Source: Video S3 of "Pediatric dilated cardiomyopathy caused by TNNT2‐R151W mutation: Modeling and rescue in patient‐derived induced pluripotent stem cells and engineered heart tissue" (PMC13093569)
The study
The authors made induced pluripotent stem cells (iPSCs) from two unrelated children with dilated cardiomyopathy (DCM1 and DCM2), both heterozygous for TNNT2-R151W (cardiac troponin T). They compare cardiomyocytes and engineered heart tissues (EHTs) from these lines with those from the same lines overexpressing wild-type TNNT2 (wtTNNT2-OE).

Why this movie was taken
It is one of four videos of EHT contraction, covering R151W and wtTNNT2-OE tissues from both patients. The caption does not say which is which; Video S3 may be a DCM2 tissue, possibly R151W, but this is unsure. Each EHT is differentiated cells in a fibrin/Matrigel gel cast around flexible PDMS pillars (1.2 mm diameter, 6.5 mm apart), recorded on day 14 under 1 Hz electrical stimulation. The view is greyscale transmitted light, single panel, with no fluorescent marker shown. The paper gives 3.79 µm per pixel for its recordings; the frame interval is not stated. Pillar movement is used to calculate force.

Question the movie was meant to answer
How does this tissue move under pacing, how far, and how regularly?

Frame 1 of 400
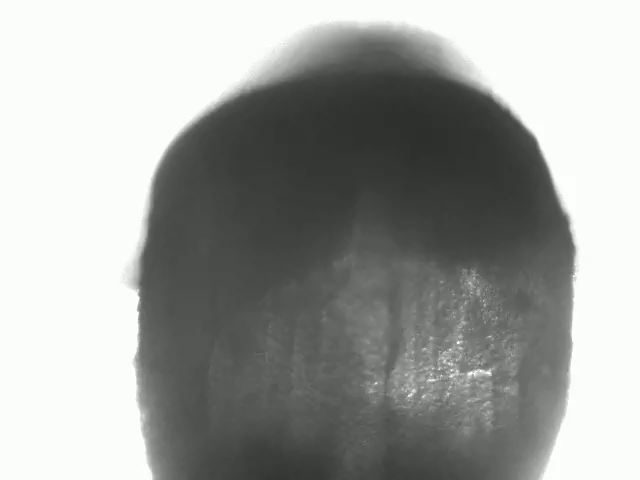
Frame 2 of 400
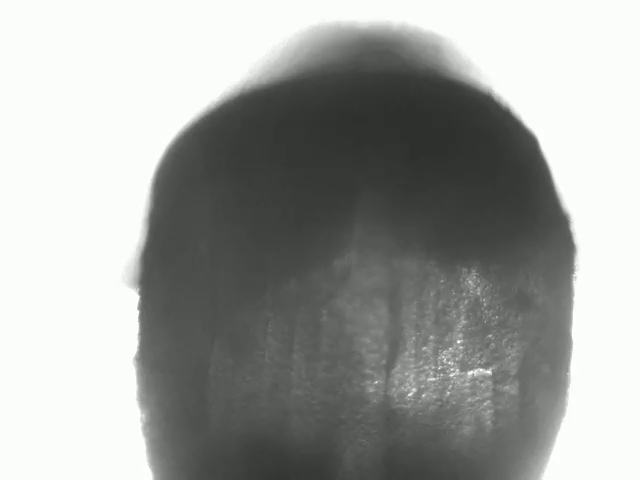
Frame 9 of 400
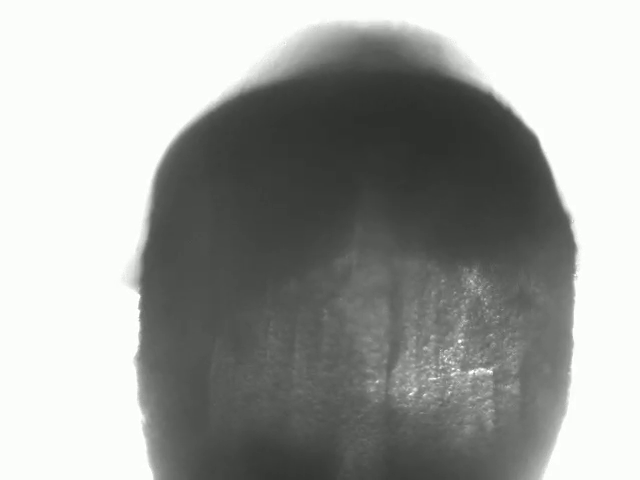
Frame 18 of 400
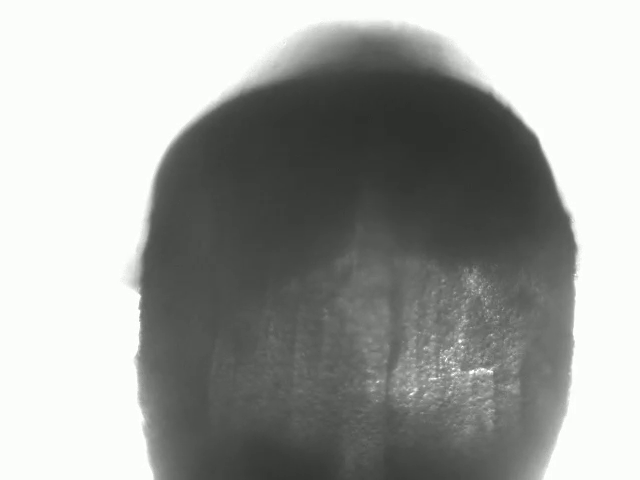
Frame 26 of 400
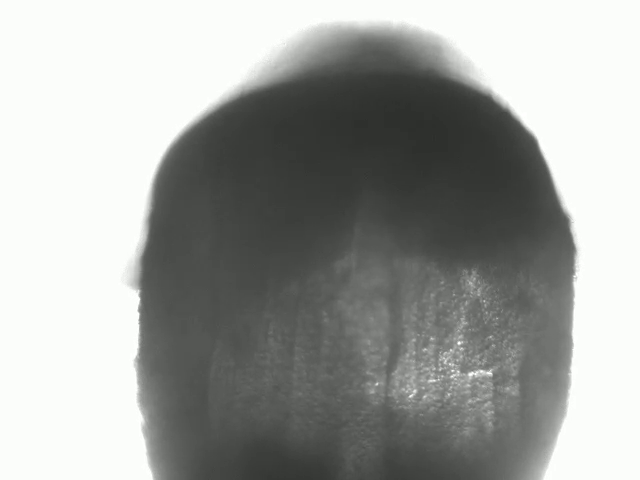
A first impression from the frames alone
This tissue beats every 34 to 35 frames, while the three companion tissues beat every 40. The peaks fall near frames 29, 63, 98, 133, 168, 202, 236, 271, 305, 340 and 374, an interval of about 34.5 frames. The notes give 40.0 frames for the other three videos. If all four share a frame rate and the others follow 1 Hz, this tissue runs about 16% faster than the stimulus, as an intrinsic pacemaker could make it do. The other reading is a different or irregular camera rate. The cause affects the force comparison, because contraction strength depends on beat rate and tissues must be compared at equal rates.

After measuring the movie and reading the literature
One heart tissue beats off the stated pacing
One of four videos of lab-grown heart tissues, all said to be paced once per second, shows a steady beat every 34.5 frames while the other three beat every 40, and camera stutter shared by all four suggests a truly faster rhythm, although no pacing pulse is visible to prove the cause.

In 1 of 4 movies the beat is off. The tissue in Video S3 contracts eleven times, 34 or 35 frames apart (mean 34.54, SD 0.36), while its three companions, measured the same way, repeat every 39.9-40.0 frames (Fourier). That much is seen. Why is untested: no pacing pulse is visible, the files carry no timestamps I could reach, and nobody can now record this tissue with pacing off.

The first question is whether tissue or camera differs. The movies hold a hidden clock. Frames are briefly held and then jump, and a held frame is frozen everywhere even during fast contraction, so this is a recording fault. The stutters come in bouts every 41.4-42.0 frames in 4 of 4 movies, including S3 (41.55 +/- 0.29), and in S3 they ignore the beat. As a control I thinned the three companions to imitate a slower frame rate: their beat moved to 34.6 frames, but their stutter moved too, to about 36 (3 of 3). S3 does not look like that. Simulation also excludes a slower grabbing clock with an unchanged camera. It does not exclude both clocks slowing together, so I put a truly faster beat, near 1.16 Hz, at about 80%.

The second question is what drives it. Pulses at 1 Hz would sweep through this cycle and, with a refractory period of 0.50-0.68 s, capture would disturb the rhythm from every one of 160 start phases; no such disturbance is seen. With 0.75 s or longer the pulses could stay hidden. A stimulator set faster would look identical. I favour the tissue's own rhythm, uncaptured, at about 60%.

The paper states 1 Hz for all tissues and, in the text read and all five figures, gives no EHT trace, frame rate or capture check; supplement images could not be displayed. The biology is ordinary: PMC6894319 describes engineered tissues with intrinsic rates above 1 Hz and others losing 1:1 capture by 1 Hz, and for that reason compares force only under controlled pacing. PMC8828044 slows its tissues with ivabradine.

The force conclusion is probably little affected. S3 moves 1-3 pixels against 30-35 in S4, while the published force-frequency slope predicts a loss of about a tenth for this rate change (inference). What remains is narrow: one example video does not share its companions' rhythm, and capture should be checked in the raw data. A mutation effect is unsupported: one tissue, inferred genotype, and the probable other mutant tissue (S1) beats every 40 frames.

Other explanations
1. Stimulator actually at about 1.16 Hz with 1:1 capture. Fits the regularity equally well; only the paper's statement of 1 Hz speaks against it. About 17%.
2. S3 recorded or retimed at about 34.6 fps, captured 1:1 at 1 Hz. Simple retiming and a slower grabbing clock are contradicted by the stutter; both clocks slowing together is not. About 20% in total.
3. Irregular dropped frames create a false short period. The stutter is real but equal in movies that keep 40.0 frames, and gives about +/-1 frame scatter. Under 2%.
4. Partial capture or entrainment by 1 Hz pulses. No phase modulation (0.16 frame; permutation 95% level 0.38). About 2%. Pulses hidden inside a refractory period of 0.75 s or more count as non-capture in the best explanation.
5. R151W raises automaticity. This concerns why the rate is high, not whether. S3 genotype is inferred, one tissue, and S1 (probable other R151W tissue, also inferred) beats at 40 frames. Untested.

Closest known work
PMC6894319 (opened): nearest. Human engineered tissues on PDMS posts; spontaneous rates 1.25 +/- 0.06 and 1.5 Hz in control tissues of two added experiments; in the force-frequency set only 4 of 13 cardiomyocyte-only tissues kept 1:1 capture over the range to 1 Hz; twitch force compared only under controlled pacing because it depends on frequency. Same: rate above 1 Hz and failed capture are known confounds. Differs: healthy lines, capture checked. What is left as new: only that one published example video of this paper departs from its companions.
PMC8828044 (opened): fibrin EHTs with ivabradine so that 1 Hz exceeds the spontaneous rate. Same problem, prevented in advance.
PMC11457505 (opened): same pillars and microscope, TNNI3 restrictive cardiomyopathy; states 1 Hz; no capture check in the passages read; its videos not examined.
PMC9584061 (opened): TNNT2 delta160E cells regular at 1 Hz, irregular spontaneous calcium in mutants; different variant and phenotype.
PMC5147943 (not opened, abstract opening only): R141W mice; beat rate not checked.

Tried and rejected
Results against the reading or uninformative:
- No separate 40-frame signal in S3: 3.7% of residual at 39.5-40 frames, less than 7.3% near 46. It neither shows nor excludes pulses, because no pulse artefact was identified in any movie to serve as positive control.
- Two clocks slowing together keep the stutter at 41.6 frames, so the clock test is not complete.
- A refractory period of 0.75 s or more makes 1 Hz pulses compatible with the data.
- S3's half-rise SD (0.36) matches S2's (0.41), so frame stutter limits sensitivity to small phase shifts.
- Background flicker clock: corner saturated at 253. Timestamps: mp4 files not in the sandbox. Time-warp fit too noisy. Phase correlation underestimates motion in S2 and S4, so edges were used; S1 and S2 edge values were not reliable enough to compare.
- A first run of the control script failed and was repeated.
- Rate as cause of weak motion: S3 moves about a tenth as much as S4; with the slope in PMC6894319 (-0.687 per Hz relative to force at 0.25 Hz), 0.16 Hz costs about 0.11 of that force. Inference from other tissues.

